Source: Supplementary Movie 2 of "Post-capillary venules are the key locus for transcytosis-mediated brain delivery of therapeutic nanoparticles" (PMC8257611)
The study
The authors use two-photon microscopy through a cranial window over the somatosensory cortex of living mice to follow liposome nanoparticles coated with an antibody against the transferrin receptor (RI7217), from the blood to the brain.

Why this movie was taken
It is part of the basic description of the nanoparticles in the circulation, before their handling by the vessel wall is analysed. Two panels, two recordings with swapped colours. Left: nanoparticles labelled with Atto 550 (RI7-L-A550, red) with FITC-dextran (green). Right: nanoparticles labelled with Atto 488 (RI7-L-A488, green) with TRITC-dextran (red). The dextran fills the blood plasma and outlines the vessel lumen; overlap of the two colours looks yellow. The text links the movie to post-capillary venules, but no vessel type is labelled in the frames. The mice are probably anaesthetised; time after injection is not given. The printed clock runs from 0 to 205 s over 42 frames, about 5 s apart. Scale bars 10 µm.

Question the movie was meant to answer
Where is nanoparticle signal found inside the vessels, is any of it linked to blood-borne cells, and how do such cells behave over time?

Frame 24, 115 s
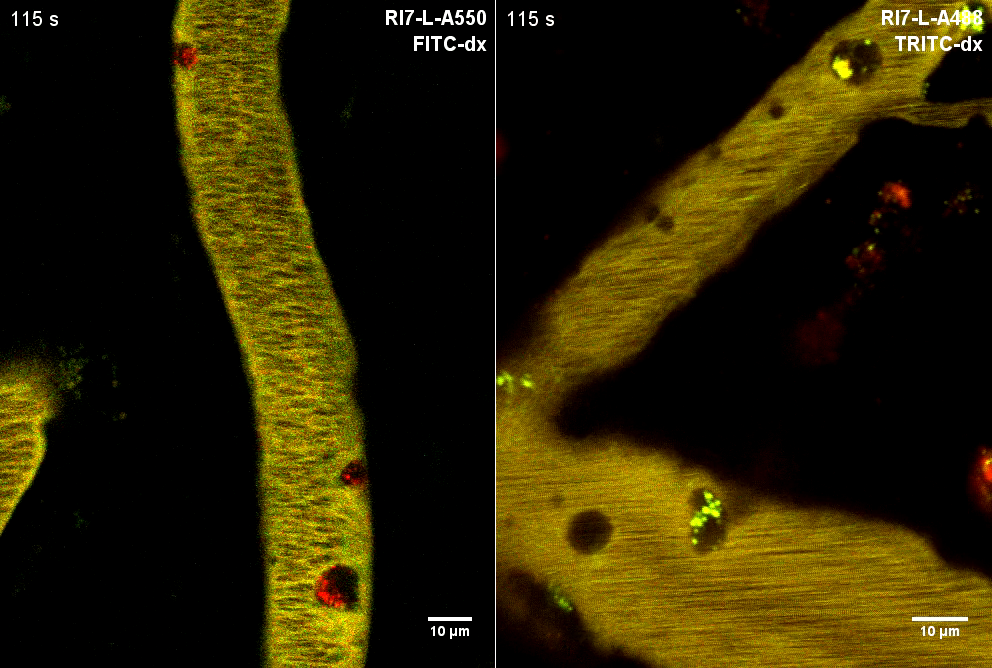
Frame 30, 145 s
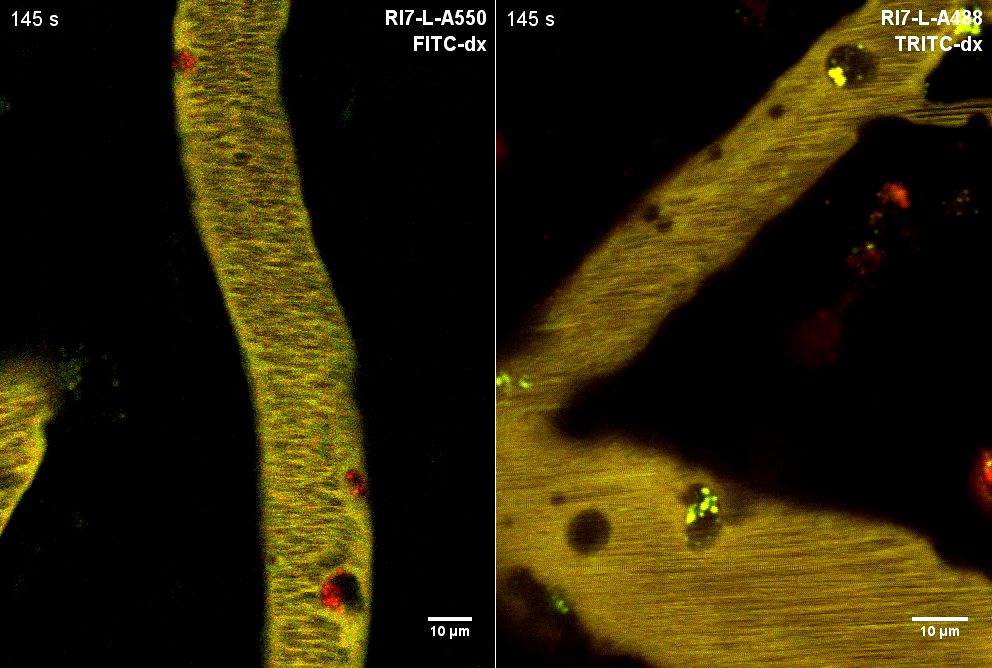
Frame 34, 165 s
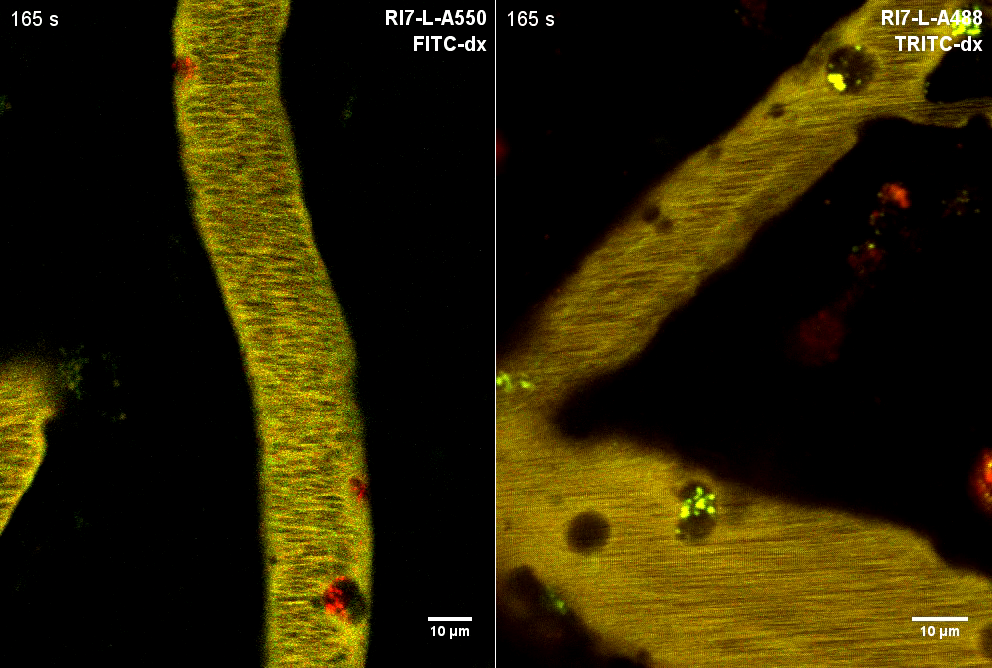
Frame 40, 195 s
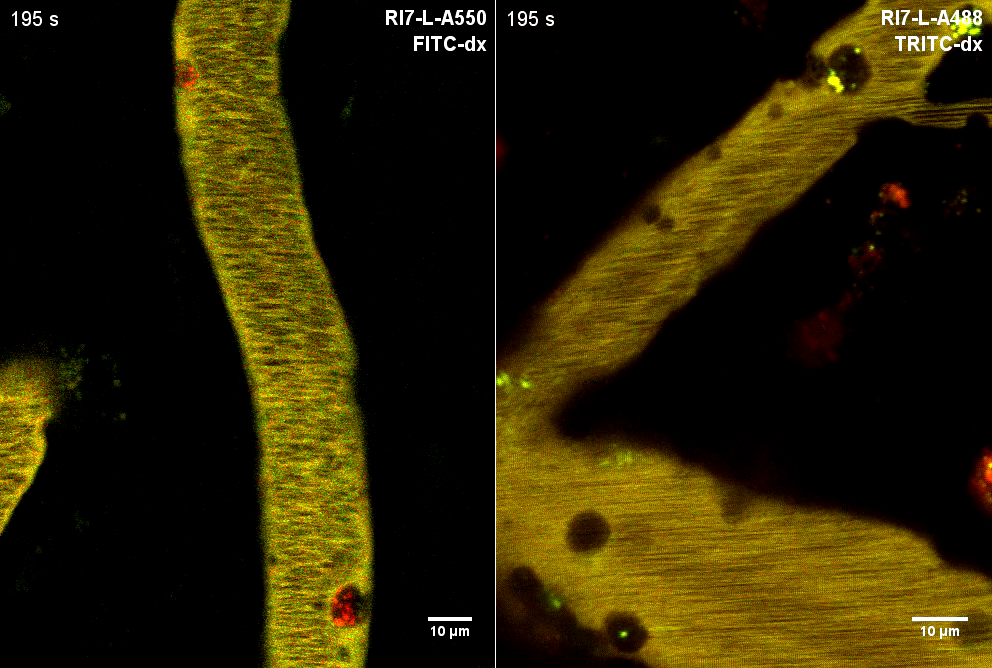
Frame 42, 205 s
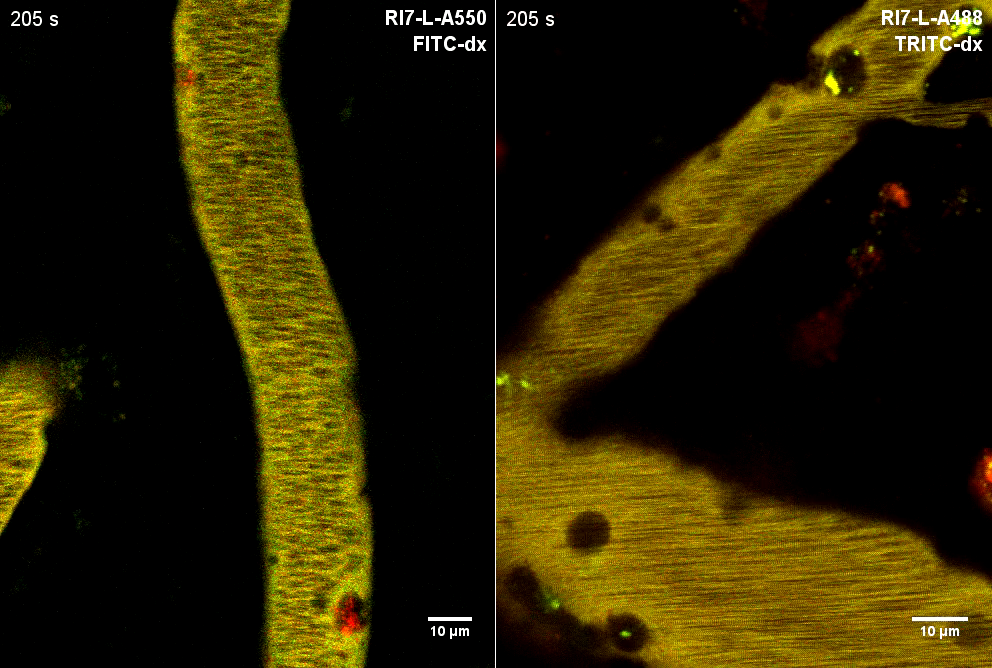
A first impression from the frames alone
A loaded cell switches abruptly from slow crawling to fast wall-hugging travel, then disappears. Seen: for about 170 s this cell creeps at a few µm/min and reshapes. From frame 36 it moves several µm per frame along the same wall, its clusters still with it. It blurs and loses its crisp dextran-free outline in frame 37, is sharp and elongated along the wall in frames 38-39, leaves faint specks in frame 40 and is gone by the end. Inference: this looks like a change of adhesion mode, from integrin-based crawling to slipping or rolling, and not a gradual speed-up. The blurred frame may catch the cell lifting or turning. It would be a route by which cargo captured at one wall site is carried away.

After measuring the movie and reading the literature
Nanoparticle-carrying white blood cell speeds up and leaves
One of six tracked nanoparticle-carrying cells, presumed white blood cells, crept along a brain vessel wall, made a small burst and slowed again, then made a much faster burst along the wall and left the imaged plane.

What cannot be tested comes first: one plane every 5 s, with no leukocyte label, flow speed or adhesion blockade, cannot tell rolling, slipping and fast crawling apart. The claimed change of adhesion mode is therefore untested, and the integrin part is inference.

What is seen is one event in one of six tracked loaded cells. A cell packed with green nanoparticle clusters on the upper wall of the large vessel moves a median 0.28 µm per frame when quiet (about 3 µm/min). Over frames 35-40 it then moves 1.1, 2.6, 5.4, 1.7 and 4.9 µm, about 16 µm in 25 s; the last step rests on faint specks. In the other five loaded cells, no 15 s stretch exceeds 5.5 µm, against 11.2 µm here, and the two highest of those are doubtful tracks. Tissue drift stays below 0.3 µm, the loaded cell on the opposite wall does not speed up, and no frames are spliced. The old site empties as the next wall stretch fills, which favours one cell.

Several measurements go against the first description. The cell had already made a 7 µm burst in frames 9-14, with the same blur, and slowed again; by the 15 s measure that first burst is no larger than peaks in three other cells. The final burst ramps up over three to four frames and pauses midway, so a gradual speed-up is not excluded. Frames 38-39 are still softer than the quiet frames.

I prefer intermittent release and slowing of an adherent leukocyte, with faster crawling past a fixed notch in the wall as the main rival. Cargo rotation fits rolling in the second burst but runs the opposite way in the first, so it settles nothing. Red-cell streaks suggest travel downstream if the raster runs top to bottom, and show no change at the burst, though that proxy was not validated. The cell fades at the wall in frame 40 and is absent afterwards; leaving the plane and detaching look the same. Transport of cargo is shown over about 16 µm only.

Supplementary Fig. 1a appears to show this very cell as a still, and the caption of 1c says loaded leukocytes keep rolling and adhering. The rebuttal cites this movie for rolling, adhesion and spreading. I found no track of the switch. Intermittent crawling in cortical venules (PMC9128835) and stop-start crawling with return to the circulation (PMC4007766) are known. What is left as new is one time-resolved example in a liposome-loaded cell, without unloaded cells for comparison.

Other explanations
(a) The same crawling mode run faster, for example rear release past a fixed notch in the lumen outline: about 25%. For: ramp, pause, elongated body (aspect ratio 1.7-2.2 in frames 38-39), notch left behind in frames 38-42. Against: peak 65 µm/min exceeds the roughly 12 µm/min microvessel patrolling speed quoted in PMC5742122.
(b) Local flow surge: about 5%. Streak angle -2.63 degrees in frames 36-40 against -2.56, SD 0.28 in frames 15-35; this proxy was not validated on a known surge, so it counts only weakly.
(c) Only slid out of the section at unchanged speed: under 5%; in-plane steps rose well above the quiet maximum. The final disappearance itself is most likely exit from the plane; detachment looks the same.
(d) Two cells: under 5%; the old site empties as the new stretch fills, cargo and area alike, though 5 s sampling cannot exclude it.
(e) Drift, refocus or splice: under 2%.
(f) Crossing the wall: under 5%; no cargo seen outside the wall in frames 40-42.

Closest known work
Nearest: PMC9128835 (opened), two-photon imaging of labelled leukocytes in mouse cortical venules. Rolling cells go with the flow and stay in one plane 2.3-20 s; crawling is much slower; some cells that others would score adherent were 'crawling intermittently'. Same: organ, method, categories. Differs: antibody label, stroke model, no switch within one cell in the passages read.
PMC4007766 (opened): cremaster neutrophils crawl continuously or stop-start; crawling ends in transmigration or return to the circulation. Differs: inflamed muscle, pauses of about 7 min.
PMC5742122 (opened): patrolling monocytes, about 12 µm/min in microvessels; jerky patrolling mentioned; LFA-1 block makes them detach.
PMC5332504 (opened): background statement that monocytes roll, adhere, crawl, then extravasate or detach.
PMC4102563 (opened): rolling and adherent leukocytes in brain vessels; no switch in the passages read.
PMC10674452 (not opened, abstract only): neutrophils as liposome carriers.
Left as new: only one time-resolved example, in one liposome-loaded cell.

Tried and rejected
Drift or refocus (at most 0.27 µm); spliced frames; opposite-wall cell moving too (no); flow surge (no change in an unvalidated proxy); reappearance downstream (none clear); rolling from cargo rotation (contradictory between bursts); the same large burst in five other loaded cells (0 of 5). First-pass tracks of the small left-panel cells flickered with threshold and were replaced by a check, where two remain doubtful. Centroids after frame 40 latched on noise and were dropped. The second tracker gives larger absolute values for the quiet phase (median net 1.5 µm per 15 s over the whole track) than the first. Literature searches found no paper on this switch in nanoparticle-loaded cells.

